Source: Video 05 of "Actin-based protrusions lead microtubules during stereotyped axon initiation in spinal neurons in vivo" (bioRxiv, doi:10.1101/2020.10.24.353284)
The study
The authors film single cells in the spinal cord of living zebrafish embryos, from about 16 hours post fertilisation, to study how newborn neurons change shape and organise their organelles and cytoskeleton up to and during axon formation.

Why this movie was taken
It belongs to the part that follows the centrosome and cilium around the stage when differentiating neurons detach from the apical surface of the neural tube. The embryo is from the Tg(arl13b-GFP) line, with cilia in green; centrosomes are labelled in magenta with centrin-RFP. No drug treatment or mutation is mentioned. Single panel, dorsal view, maximum projection of a confocal z-stack. The white arrowhead marks one cilium and centrosome followed over time. The apical and basal surfaces are not labelled in the frames shown. The printed clock runs from 0.0 to 35.0 min over 15 frames, so about 2.5 min per frame if evenly spaced. Scale bar 10 µm.

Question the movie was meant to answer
Where are the marked cilium and centrosome over time, and how are they placed relative to each other?

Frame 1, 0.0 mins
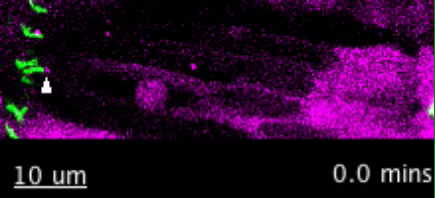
The neural tube here is a neuroepithelium whose cells span from an apical surface at the midline to a basal surface at the lateral edge. In such cells the centrosome normally sits at the apical end as a basal body, its mother centriole templating a primary cilium that projects into the lumen and can receive signals such as Hedgehog. A newborn neuron must give up this attachment before it becomes fully neuronal, and the movie asks what becomes of its cilium and centrosome as it does.

At the start, the marked cell still appears apically anchored. Its Arl13b-labelled cilium, about 3 µm long, lies among a row of neighbouring cilia that probably marks the apical surface, which is not labelled. Its centrin-RFP spot sits at the cilium's inner end, on the side facing the tissue, as expected of a basal body with its cilium pointing toward the midline.

Diffuse centrin-RFP, probably unincorporated protein in the cytoplasm, fills thin processes, a small round body about 14 µm deeper and large cell bodies roughly 35–50 µm away, presumably near the basal side; I cannot tell which belongs to the marked cell. Two other centrin spots lie about 8 and 20 µm inside the tissue without visible cilia, possibly centrosomes of other cells. Whether the marked cell has begun detaching cannot be judged from one frame.

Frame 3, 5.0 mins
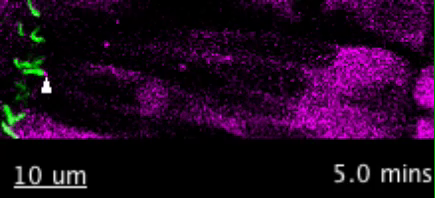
The marked cell still holds its cilium and centrosome at the presumed apical surface. Over these 5 minutes the Arl13b-labelled cilium stays in the row with its neighbours at about the same length, and the centrin-RFP spot remains at its inner end. The pair is therefore still coupled, with no inward movement that would suggest detachment. That fits a basal body still docked at the apical membrane, although junctions and membrane are unlabelled, so early loosening of the attachment would go unseen.

Neighbouring cilia change angle and brightness from frame to frame, probably by swinging in the lumen or shifting in depth. Deeper in the tissue, one centrin spot without a visible cilium shifts about 1.5 µm toward the apical side and fades. If it is a centrosome, it may be moving within another cell, or that cell may be shifting.

The basal cell bodies also change outline and their diffuse centrin-RFP dims, but a small change in imaging depth or bleaching could explain that.

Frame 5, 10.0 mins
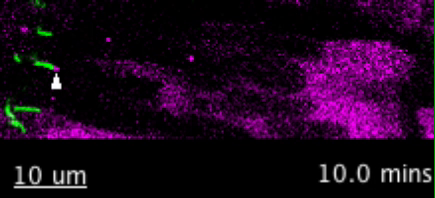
The marked cell keeps its cilium and centrosome joined, and the pair may be starting to leave the apical surface, centrosome first. The centrin-RFP spot moves about 1.5 µm toward the tissue interior, and the Arl13b-labelled cilium follows with its length still near 3 µm. So far the cilium is neither visibly shortened nor shed, and the basal body remains at its inner end.

How much of this is true retraction is uncertain. By 7.5 min the pair had moved inward roughly 0.6 µm while its neighbours barely did, but between 7.5 and 10 min several neighbouring cilia and a deeper centrin spot also shift basally, so much of the later movement is probably tissue drift. Shrinkage or pulling of the apical process could move the pair inward, but neither membrane nor actomyosin is labelled.

Some neighbouring cilia fade, probably by leaving the imaged depth. The deep centrin spot that dimmed earlier is bright again, so its fading was not loss of a centrosome.

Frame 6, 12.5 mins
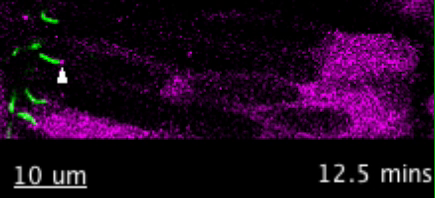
The marked cell makes no clear further progress away from the apical surface. Its centrosome sits about 0.7 µm deeper, but the inner ends of cilia on either side shift basally by as much or more, and the whole row also slides along the tube's length. The marked pair is mostly being carried with its neighbours, probably by embryo growth or drift. This weakens the earlier suggestion that retraction is under way; only the small inward lead before 7.5 min supports it.

The centrin-RFP spot stays at the inner end of the Arl13b-labelled cilium, which is still about 3 µm long. The basal body and cilium thus remain one unit, with no sign of disassembly or shedding.

The shift is not uniform: one deeper centrin spot moves along the tube but not basally, so the tissue may be deforming slightly or that cell moving independently. A neighbouring cilium becomes strongly curved, perhaps bent passively within the lumen.

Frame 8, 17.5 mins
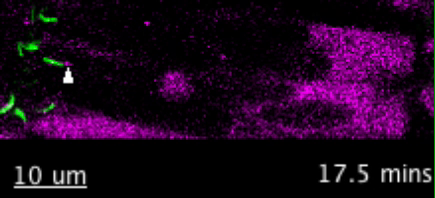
The marked cell may now be starting to draw its cilium and centrosome away from the apical surface, as a unit. The pair hardly moves by 15 min, then the centrin-RFP spot shifts about 0.8 µm basally by 17.5 min. A neighbouring cilium and the round centrin-RFP body shift by about two thirds as much in that last step, so most of the step itself is shared. Over the whole interval, however, the inner ends of the nearest cilia and the round body end where they began or slightly apical, leaving the marked pair a net lead of roughly 0.7–1 µm. That is small, but it revives the retraction I had judged weakly supported.

The Arl13b-labelled cilium trails behind the basal body at close to its earlier length, which argues against shedding or marked resorption so far. Shrinkage of the apical process, or force on the centrosome, could pull both inward; neither is labelled.

Deeper in the tissue, a centrin spot without a visible cilium appears about 3.5 µm basal to the earlier one, then 1 µm further on. It could be the same centrosome moving or a different one entering the imaged depth. The round body, about 4 µm across, stands out more clearly as the processes overlapping it dim; it may be a swelling in a cell process.

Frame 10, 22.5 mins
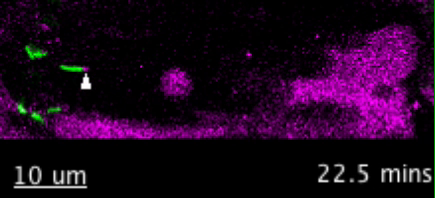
The marked cell takes its largest inward step so far, then pauses. The centrin-RFP spot moves about 2.6 µm basally by 20 min and holds its position to 22.5 min. Tissue drift explains part of this: most neighbouring cilia also shift about 1–1.5 µm basally by 20 min, one by nearly as much as the marked pair, and the round centrin-RFP body shifts about 0.7–1 µm. That body and the basal cell edges then slip partly back while the marked centrosome does not, so a true retraction of roughly 1 µm relative to most of its surroundings is likely.

The Arl13b-labelled cilium, still about 3 µm long, stays behind its basal body and lies within about 10 degrees of the apicobasal axis. It was similarly aligned at 15 min, so the angle is not good evidence of towing. Even its tip now lies deeper than the inner ends of the cilia on one side, so the cell is probably withdrawing it intact rather than shedding it. Whether the cilium remains in an attached apical endfoot is unknown without a membrane label.

A deeper centrin spot without a visible cilium also lies about 3.5 µm more basal than at 17.5 min, then pauses. If it is one centrosome, a second cell is moving its centrosome basally too.

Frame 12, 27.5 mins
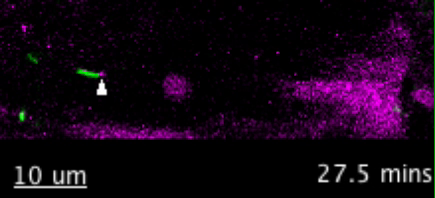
The marked cell is now clearly moving its centrosome and cilium away from the apical surface. The centrin-RFP spot advances about 1.3 µm basally by 25 min and nearly 1 µm more by 27.5 min, while the round centrin-RFP body and the neighbouring cilia still in view barely shift basally and the basal cell edge slips slightly apically. Drift therefore cannot account for this step, which firms up the earlier, tentative case.

The Arl13b-labelled cilium keeps pace at about 3 µm long, with the basal body leading and the tip pointing back toward the midline. The tip now lies about 5 µm basal to the remaining neighbours, so the cell is keeping its cilium. A shortening apical process, perhaps driven by actomyosin, could carry the pair at its tip. Alternatively, a microtubule-based pull could move it down a process that is still attached: in zebrafish retinal neuroblasts, some cilia move basally before the apical process retracts (PMC4823885). Membrane is unlabelled, so the movie cannot separate the two.

Several neighbouring cilia fade or disappear, and the basal cell bodies dim and change outline; a change in imaged depth probably explains much of this. Beside the basal cells, a compact centrin spot seen at 25 min is joined by a faint cilium at 27.5 min with a weak centrin spot at its outer end, probably another ciliated cell coming into the imaged depth.

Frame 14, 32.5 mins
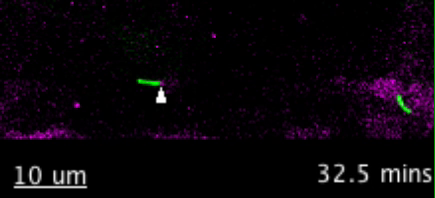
The marked cell's centrosome and cilium speed up sharply: they travel about 8 µm basally in 5 min, roughly 4 µm in each 2.5-min step, compared with about 2 µm over the previous interval. The round centrin-RFP body barely moves by 30 min before it all but fades. In the second step, a centrin spot left on the apical side and a cilium near the basal cells both shift about 0.6–0.8 µm basally, so drift is a small part of the movement.

The Arl13b-labelled cilium stays about 3 µm long, still trailing toward the midline behind the centrin-RFP spot, which is faint by 32.5 min. The cell therefore carries its cilium along rather than leaving it at the apical surface. The speed-up may mean a remaining apical attachment has given way, or that the pair is being pulled faster along a process that is still in place. The similar steps suggest sustained pulling or process shortening rather than one brief recoil, but membrane, junctions and motors are unlabelled.

The cilium near the basal cells was faintly visible at 27.5 min, so it probably came into the imaged depth rather than growing. It lies across the basal cell edge and the dark gap beyond it, so its owner is unclear. The apical neighbours are no longer in view.

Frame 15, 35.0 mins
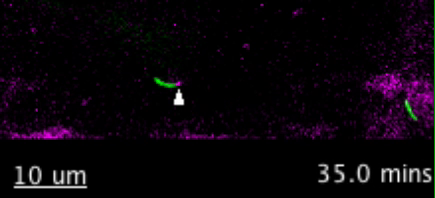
The marked cell goes on moving its basal body and cilium toward the basal side, but much more slowly: the pair advances about 2.2 µm, compared with roughly 4 µm in each of the two previous steps. The centrin spot left on the apical side and the cilium near the basal cells both shift about 1 µm the same way, so only about 1.3 µm is probably true movement through the tissue. The slowing could mean that tension in a shortening apical process is relaxing, or that the centrosome is nearing the cell body. In the projection it now lies where the round centrin-RFP body was, but depth and membrane are not shown, so whether that body belongs to this cell is unknown.

The Arl13b-labelled cilium keeps its length of about 3 µm and still trails behind the centrin-RFP spot, which is distinct again, so its earlier faintness was not loss of the centrosome. The cilium now curves, probably bent passively as the cell or its surroundings press on it. By the end, the cell has carried basal body and cilium inward as one unit, with no visible shedding or resorption. Axon formation is not shown.

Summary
Neuroepithelial cells typically hold a basal body and primary cilium at their apical end, and a newborn neuron must give up that apical attachment. Here the marked cell keeps the two joined and carries them basally.

From 0 to about 15 min the pair stays close to the row of neighbouring cilia that probably marks the apical surface, and much of its small movement is shared drift. From 17.5 to 27.5 min it pulls ahead of its neighbours in steps and pauses, with the centrin-RFP spot moving nearly 5 µm basally. Movement is fastest from 27.5 to 32.5 min, at about 4 µm per 2.5-min step, then slows to about 2 µm by 35 min, half of it drift. Total displacement is about 18 µm, of which about 14 µm is relative to the surroundings.

The Arl13b-labelled cilium stays about 3 µm long and trails the basal body. In chick, by contrast, most ciliary membrane is shed at apical abscission and a short remnant regrows (PMC7252506). An intact cilium argues against that kind of shedding in this cell. Process shortening could carry the pair, perhaps after an apical attachment gives way, or a pull on the centrosome could move it along a process still in place; membrane, junctions and motors are unlabelled. Axon formation is not shown.

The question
The marked centrosome and cilium begin at the presumed apical surface and end about 18 µm further basal. The centrosome stays at the cilium's basal-facing end throughout, leading the movement, while the cilium points back toward the midline. The movie answers clearly how they are placed relative to each other: the 0.0, 10.0, 17.5, 27.5 and 35.0 min frames all show the coupled pair, although centrin-RFP is faint around 32.5 min. It answers their position only partly. The 27.5 and 35.0 min frames show the pair leaving the apical row, but with no apical, basal or membrane label, the time of cell detachment and the position within the cell remain unknown.

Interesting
1. The movement accelerates after 27.5 min to about 1.5–1.8 µm/min, then slows. An apical attachment may have released under tension, or the pair may have travelled inside a process that was still attached, as some cilia do in zebrafish retinal neuroblasts (PMC4823885). In another neuron filmed in this study, the marked tip of the apical process moved more slowly, at most about 0.9 µm/min. I am sure of the speed change, but not of its cause. Imaging membrane with N-cadherin or ZO-1, cutting the process by laser, and inhibiting myosin or microtubules would test this.

2. The cilium keeps its length during the movement, then curves by 35 min. The neuron may keep a compartment able to sense signals such as Hedgehog. Retention is well supported here; signalling is a guess, and the bend could be passive. A ciliary membrane marker, a Smoothened or ciliary calcium reporter, and longer filming would help.

3. Other centrosomes may be at different stages. A deep centrin spot without a visible cilium lies about 9–10 µm more basal at 30 min than at 12.5 min, also with steps and pauses, if it is one centrosome throughout. Beside the basal cells, a centrin spot at 22.5–25 min is followed by a cilium at the same place, with a weak centrin spot at its outer end at 27.5 min. That cilium probably entered the imaged depth and its owner is unknown. Mosaic membrane labelling with a neuronal marker and a deeper z-stack could identify both.

